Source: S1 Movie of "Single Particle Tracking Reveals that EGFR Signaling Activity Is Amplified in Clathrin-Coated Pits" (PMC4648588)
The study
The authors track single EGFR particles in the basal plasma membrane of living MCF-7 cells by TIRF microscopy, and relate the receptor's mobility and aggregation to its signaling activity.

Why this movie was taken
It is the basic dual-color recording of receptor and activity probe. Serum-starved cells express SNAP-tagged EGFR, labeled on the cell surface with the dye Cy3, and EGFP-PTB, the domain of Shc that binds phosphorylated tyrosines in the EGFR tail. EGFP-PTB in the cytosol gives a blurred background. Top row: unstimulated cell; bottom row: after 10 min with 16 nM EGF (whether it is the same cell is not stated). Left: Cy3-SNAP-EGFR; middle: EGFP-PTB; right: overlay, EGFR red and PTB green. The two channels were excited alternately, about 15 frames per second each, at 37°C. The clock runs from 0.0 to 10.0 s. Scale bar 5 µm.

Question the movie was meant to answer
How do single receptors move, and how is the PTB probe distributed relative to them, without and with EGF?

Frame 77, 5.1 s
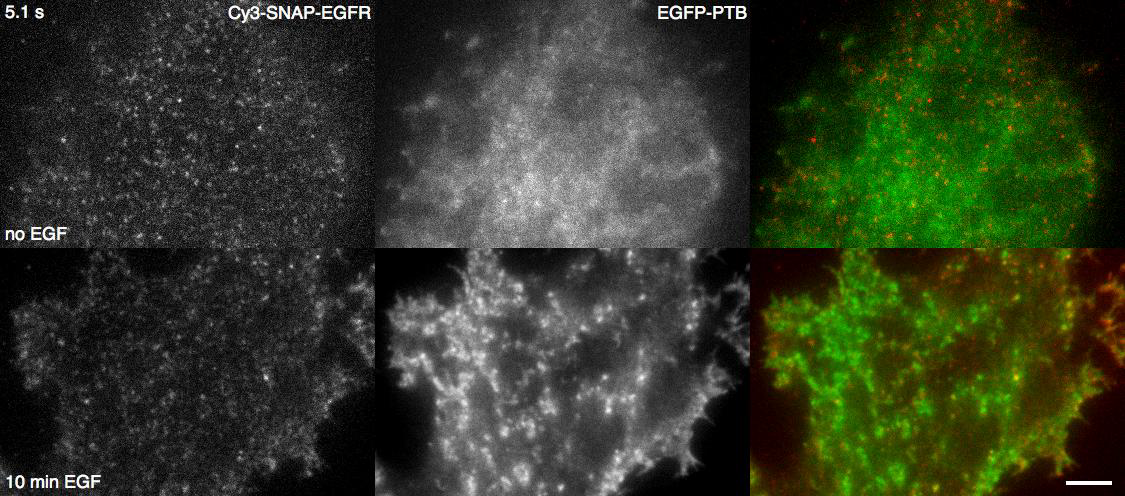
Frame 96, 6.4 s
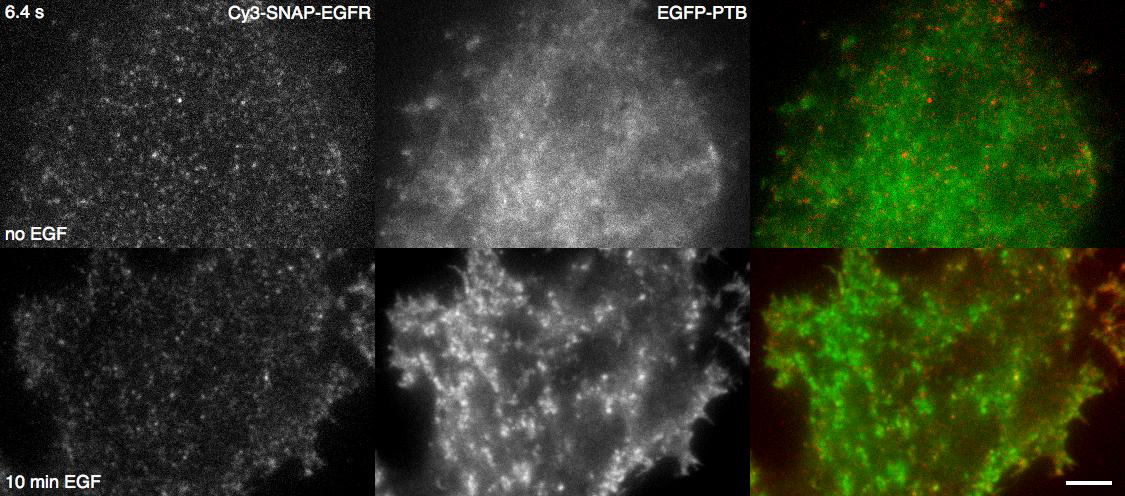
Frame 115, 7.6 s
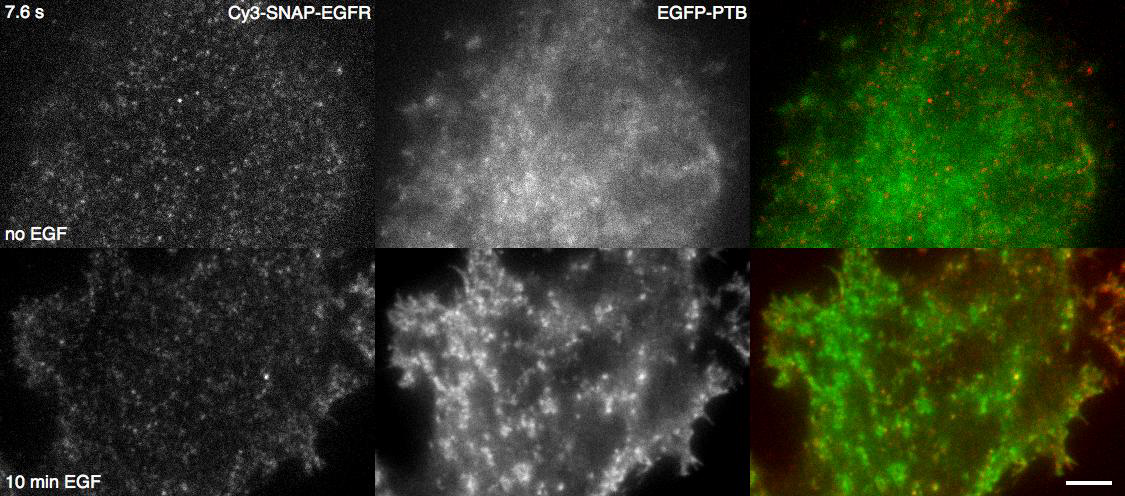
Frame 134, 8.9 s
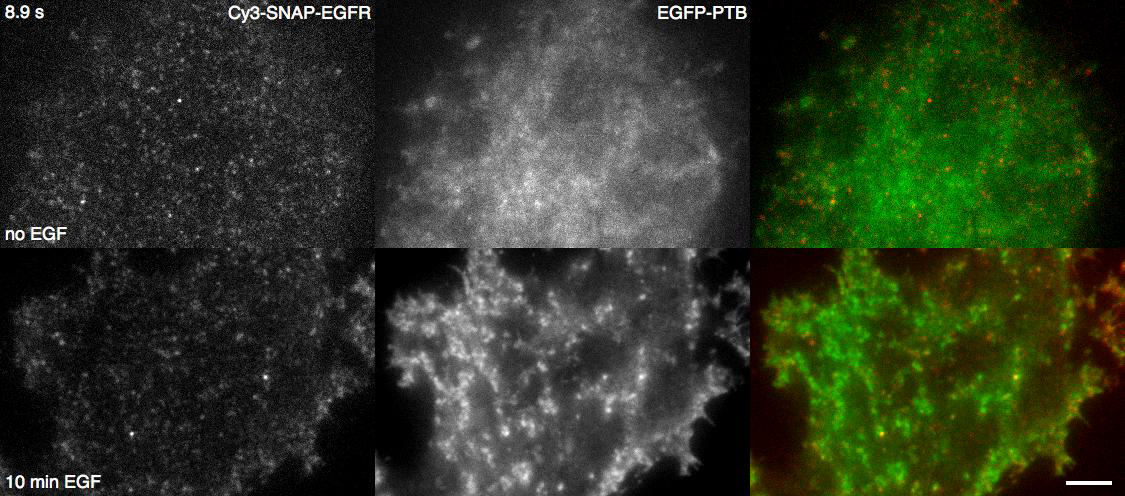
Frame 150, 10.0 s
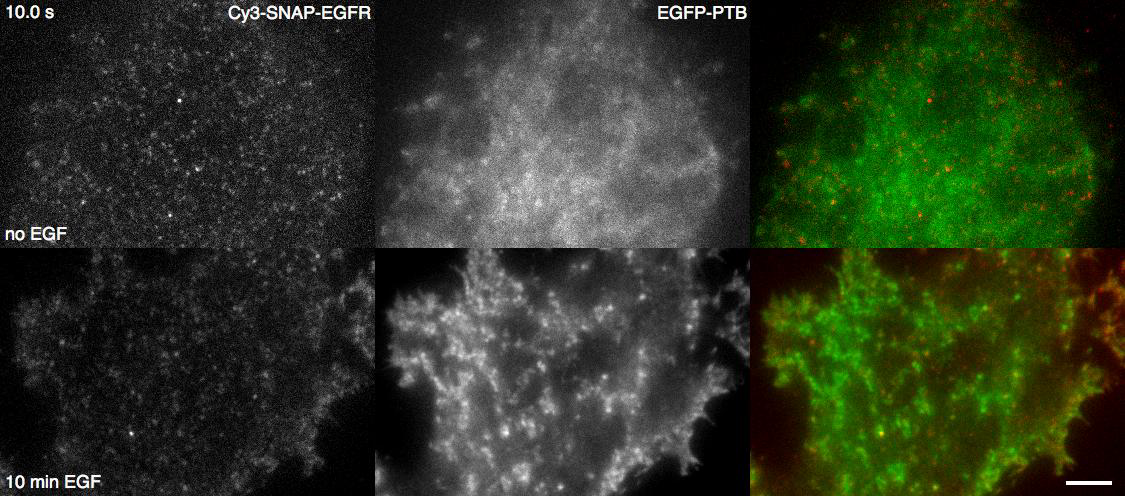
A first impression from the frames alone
EGFR moves onto an existing PTB punctum, and receptor and probe then brighten together within about half a second. Seen: a dim EGFR spot lies beside a steady PTB punctum from about 7.6 s. At 8.2-8.6 s the receptor signal shifts about 0.4 µm onto it and brightens strongly, PTB rises by about 70% in the same interval, and both remain to 10.0 s. Established: PTB reports phosphorylated tails, and a Cy3 dye leaving a dark state cannot raise an independent EGFP signal. Inference: an active receptor cluster is captured by a site that already holds docked probe, such as a coated pit or signalling patch, so docking sites would grow by fusion of clusters and not only by local phosphorylation. The competing reading is that membrane or a subsurface endosome moved toward the glass. The sideways shift before brightening favours capture but does not prove it.

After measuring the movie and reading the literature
A receptor spot carries its own activity probe
In one EGF-treated cell, one EGFR spot that already carried the phosphotyrosine probe moved about 0.4 µm and brightened in both colors; movement of a small receptor-loaded body near the glass would explain it, and capture by a waiting docking site is not shown.

What cannot be tested comes first: this cell has no membrane, endosome or clathrin marker and one TIRF depth, so the cause of the brightening is inferred. One event in one cell was analysed in full.

The first reader saw an EGFR spot slide onto a steady PTB punctum, both signals brighten, and read it as capture of an active cluster by a site with docked probe.

The visible event is real. Between frames 122 and 135 the spot moves about 0.42 µm and its fitted amplitude rises at least 2.3-fold, with some saturation. PTB at the end point rises 81% above local background, more than ten times the null spread. Drift, frame duplication and crosstalk do not account for it.

The premise of capture does not hold. The 'punctum' is a patch about 1 µm wide with two static lobes, present from the start, and the new bright PTB spot lies about 0.3 µm from the nearer one. The EGFR spot brings PTB with it: in unmodeled differences PTB falls where the receptor leaves and rises where it arrives, over two displacements, the first on a dim track. A PTB component tied to the receptor track fits better than a brightening fixed site, by a modest margin.

Why both colors brighten is less certain. With labels that report no activity, 24 of 42 (S3) and 51 of 82 (S4) receptor up-steps are joint after EGF, against 2.4% by chance; 18 of 46 are in this cell, and few are without EGF. That test does not separate arrival from brightening; brightening while moving was clear in 2 of 5 tracked S3/S4 events, one rising about tenfold in both colors. So probe docking is not needed, but these labels sit on the receptor and would also brighten if clusters merged. An endosome or vesicle approaching the glass is my preferred cause, at about 60%; Cy3 puncta inside cells, some PTB-positive, are consistent.

Against my reading: patch-integrated PTB rises 17%, PTB may lag position by 0.1 s, its centroid trails EGFR during the move, and the PTB:EGFR ratio is not constant. Some probe gain on arrival remains possible.

The source paper reports PTB on bright EGFR spots, pairs moving together and capture in pits. Shc1 on p-EGFR endosomes is published. The corrected finding is ordinary, and growth of docking sites by fusion is untested. A membrane marker, an endosome marker and two TIRF depths would settle it.

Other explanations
1. Capture by, or merger with, a pre-existing docking site (the reader's reading). About 12%. For: it stops beside a PTB patch; integrated PTB +17%; possible 0.1 s PTB lag. Against: PTB came with the EGFR; both static lobes persist; it rests about 0.3 µm from the nearer one.
2. Lateral move of a PTB-carrying cluster into a coated pit where more receptor and probe accumulate. About 20%. For: the source paper's model and the possible PTB lag. Against: more than doubling in about 0.5 s is fast, and no separate incoming spots were noticed (not measured systematically). No clathrin channel here.
3. Cy3 leaving a dark state, or two unrelated spots. About 6%. Against: PTB lost at departure and gained at arrival; EGFR up-steps without EGF in S1 are joint in only 5 of 168.
4. Drift, focus change, crosstalk or splice. About 2%.

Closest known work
PMC4648588 (opened, source; nearest): same cells; EGFR-PTB particles that move together, capture and aggregation in pits. Differs: population statistics, no single joint brightening described in the passages read.
PMC4384751 (opened, passages): in HeLa cells Shc1 recruitment to endosomes follows p-EGFR, and endosomes fuse and divide. Same: membrane bodies carrying active EGFR and a PTB-domain adaptor. Differs: fixed-cell staining, no TIRF, no single event.
PMC11828472 (opened, passages): VAV2 stays with EGFR on endosomes in live cells. Differs: other effector and cell.
PMC4327388 and PMC7889693 (abstract openings only): EGFR transit compartments; light-sheet imaging of endosomal EGFR movement.
Left as new: only the frame-by-frame description of one event; no new mechanism.

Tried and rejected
Single-Gaussian PTB fits with free width hit the width bound, since the patch has two lobes. A model with both moving and fixed-end components has the lowest SSE (1.294M) but is degenerate, with negative amplitudes, so it was not used; it therefore does not exclude some gain at the end point. The EGFR track before about frame 112 is dim and only supportive. Two-wavelength penetration depth was not decisive. S5 gave too few steps. S4B tracks could not be registered to this event.

